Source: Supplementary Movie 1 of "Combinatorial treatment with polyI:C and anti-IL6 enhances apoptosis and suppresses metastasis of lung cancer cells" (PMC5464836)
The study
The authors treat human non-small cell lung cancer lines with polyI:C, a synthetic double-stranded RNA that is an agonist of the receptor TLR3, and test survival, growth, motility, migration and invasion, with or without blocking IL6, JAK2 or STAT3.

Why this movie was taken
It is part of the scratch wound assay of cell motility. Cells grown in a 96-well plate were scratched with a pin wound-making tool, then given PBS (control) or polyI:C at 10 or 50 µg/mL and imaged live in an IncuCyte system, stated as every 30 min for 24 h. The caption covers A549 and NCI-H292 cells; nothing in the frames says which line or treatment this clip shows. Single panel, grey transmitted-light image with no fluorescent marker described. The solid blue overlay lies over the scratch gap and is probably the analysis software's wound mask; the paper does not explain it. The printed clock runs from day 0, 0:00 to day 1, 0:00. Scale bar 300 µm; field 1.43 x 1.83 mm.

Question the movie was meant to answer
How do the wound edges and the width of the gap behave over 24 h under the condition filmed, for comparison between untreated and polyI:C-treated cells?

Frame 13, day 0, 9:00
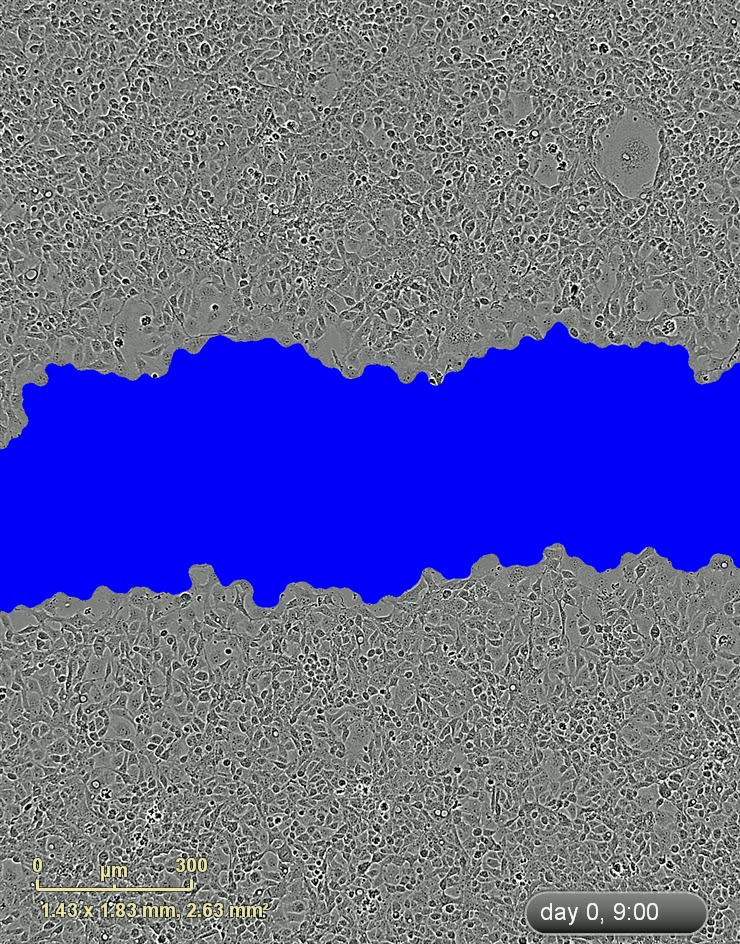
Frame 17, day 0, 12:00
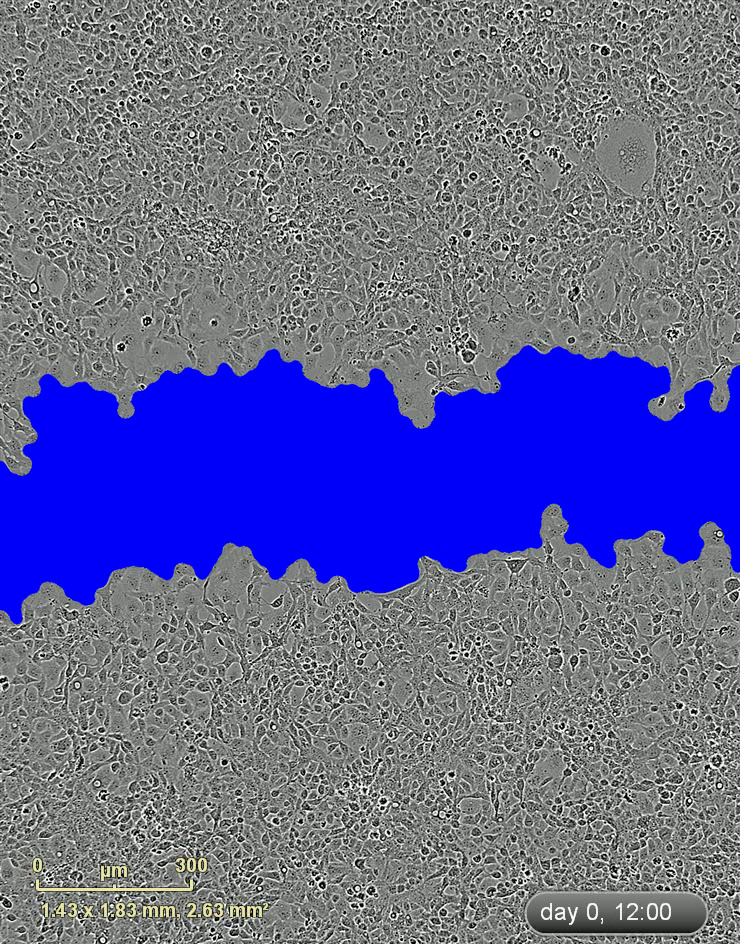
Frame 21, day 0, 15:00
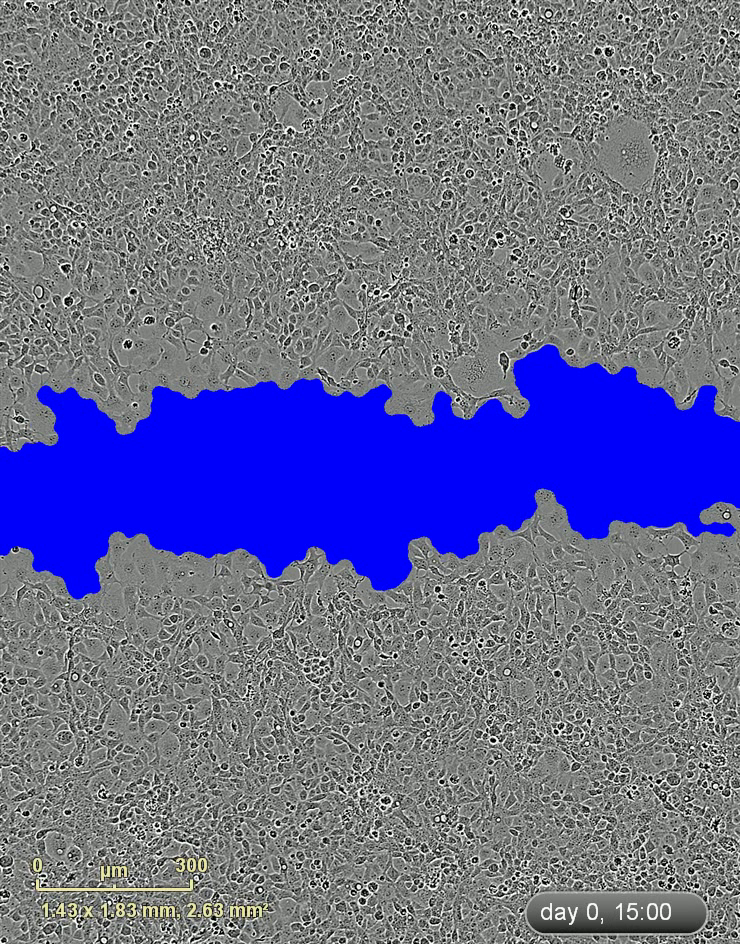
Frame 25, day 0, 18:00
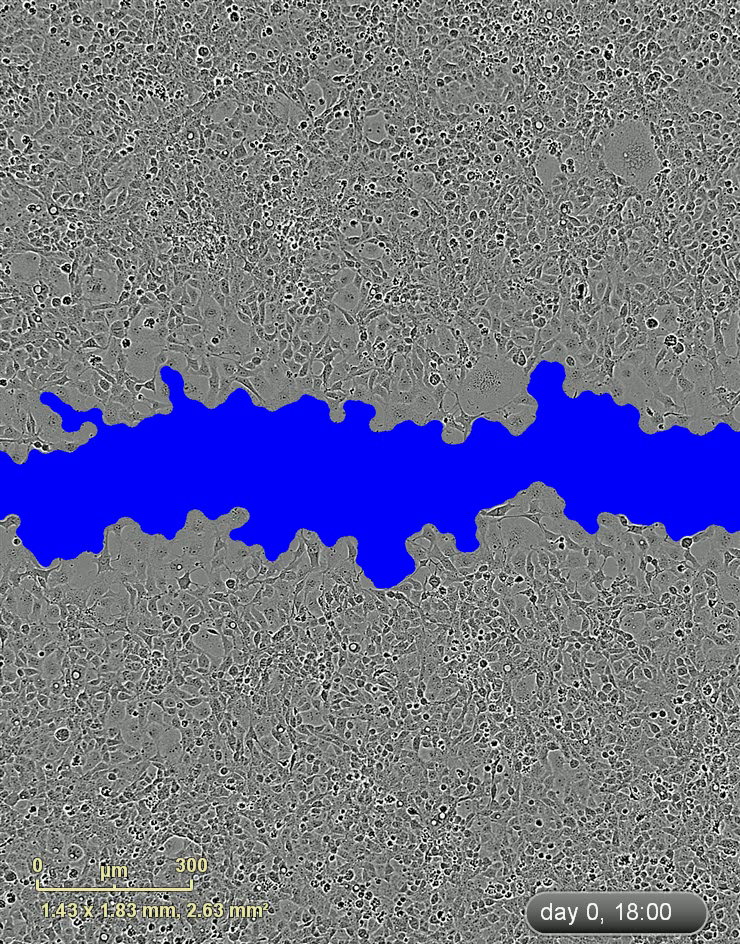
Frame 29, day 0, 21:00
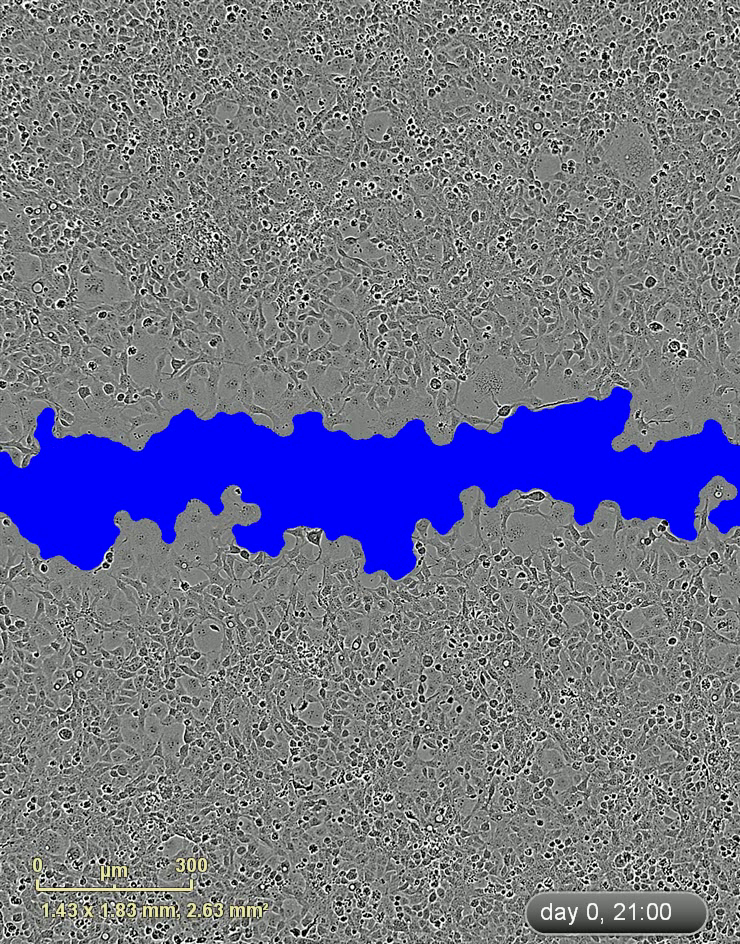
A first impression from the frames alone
A giant marginal cell rounds up, breaks into a cluster, then a single giant with the same granular centre returns. Frames: the giant lies flat with a dotted centre at 9:00–9:45. It is one very large sphere, roughly 45–50 µm across, at 10:30 and 11:15, and a cluster of rounded bodies at 12:00–12:45. From 13:30 to 24 h one broad, granular giant occupies the same place. Known: polyploid cells often attempt multipolar mitosis and fail cytokinesis, with daughters re-fusing. Inference: this is an attempted division followed by re-fusion or failed cleavage in a cell that still holds its place in a migrating margin. A less usual reading is reversible fragmentation under stress (anastasis-like recovery), or smaller cells crowding over a giant that was briefly contracted.

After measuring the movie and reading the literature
Giant cancer cell balls up, lobes, then re-flattens
A giant lung cancer cell behind the wound edge balls up, becomes a cluster of lobes and is followed in the same place by one flat giant, most likely a failed division; of four large cells seen to ball up and lobe across the movies, one clearly and one probably ended as a single flat giant.

What cannot be tested comes first: there are no DNA, spindle, membrane or caspase markers, frames are 45 min apart, and the cell's identity through its clustered stage rests on position.

The first reader's sequence is real for one cell. A broad flat cell with a dotted centre sits just behind the upper wound edge from about 1:30. It retracts at 9:45, is a sphere about 40-45 µm across at 10:30 and 11:15, and a cluster of rounded bodies at 12:00. A granular patch appears beside them at 12:45, and one flat giant lies there from 13:30 to 24 h.

'The same granular centre' is not established. Texture is lower in frames 19-24 than before rounding, but by frame 33 it is back at the earlier level. Fading before rounding appears in a small window and not in a larger one. Small bodies persist beside the new giant.

The sister movies give three more cells that ball up and lobe. In other3 a giant's dotted nucleus loses its structure, the cell becomes a sphere tethered by retraction fibres, then a rosette, and probably respreads, partly hidden. In other2 a giant ends as a refractile ball to 24 h, probably dead, and showed no steady nuclear fading beforehand. In other4 a smaller large cell lobes and then becomes a partitioned group that may have divided. So 1 clearly and 1 probably of 4 such cells ended as a single flat giant.

I favour, at about 70%, a probably multipolar division that failed, followed by respreading, for the cell reported. The strongest support is the nuclear break-up in other3, which is a different cell. Regression and re-fusion cannot be separated. Slippage with blebbing is the nearest rival; replacement by another giant is less likely because none was seen nearby. Nothing specific supports recovery from a death programme.

The source text passages, Figures 2 and 8 and Supplementary Figures 2 and 5 concern wound closure, apoptosis and inhibitors, without mention of giant cells. The behaviour is known: a multinucleated lung cancer cell splitting in four and fusing back into one (PMC4891019), and regressed cleavage in sarcoma cells (PMC2669054). What remains new is an unremarked occurrence in a wound assay. Giants that never round were not counted and treatments are unlabelled, so neither a rate nor an effect of polyI:C or of the wound can be claimed.

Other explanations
1) Mitotic exit without real cleavage (slippage with blebbing): fits lobes and respreading; about 13%. 2) A different giant moved in after the first died or divided: bodies persist, and the other4 cell may have divided; but no other dotted giant was seen nearby and the granular patch emerges at the cluster; about 10%. 3) Recovery from a death programme: lobes resemble blebbing and other2 probably shows death, but nothing specific supports recovery and there is no caspase signal; about 4%. 4) Brief contraction with cells crowding over: does not explain an isolated smooth sphere followed by lobes; about 3%. Image artefact: excluded as main cause, since the cell is seen outside the mask over many unrepeated frames.

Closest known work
Nearest: PMC4891019 (opened at passages): a multinucleated LC-HK2 lung cancer cell entered multipolar mitosis, divided into 4 daughters and these fused into one multinucleated cell. Same sequence; differs in chrysotile treatment, H2B-GFP marking and no wound edge. Left as new: only an unmarked occurrence in a wound assay. PMC2669054 (opened): constriction stops and reverses, leaving one binucleate myxofibrosarcoma cell; starts mononuclear. PMC9957731 (opened): multipolar endomitosis and nuclear fragmentation in polyploid giant cancer cells. PMC6721694 (opened): heat-induced polyploid cells undergo multipolar divisions. PMC6199859 (opened): drug-induced giant A549 cells, divisions almost absent under the drug.

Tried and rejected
My first report said other4-6 held no comparable event; inspecting the top candidates found the other4 cell, so that is withdrawn. The claim of a lastingly finer granular centre is also withdrawn (frame 33 and other2 overlap). Spot counts (33-47 throughout) had no control and are not used. The detector's first version gave no output; the rewritten one yields thousands of weak hits, so only its strongest are used and weaker ones remain unchecked. Threshold area segmentation fragmented cells. The intended non-dividing giant control was cropped off its nucleus, and giants that never round were not counted, so no rate is given. Mask area left at frame 33 (20%, 27%, 36% in main, other2, other3) hints at rising dose but is a guess; the mask reads zero in other6 although a gap is visible.

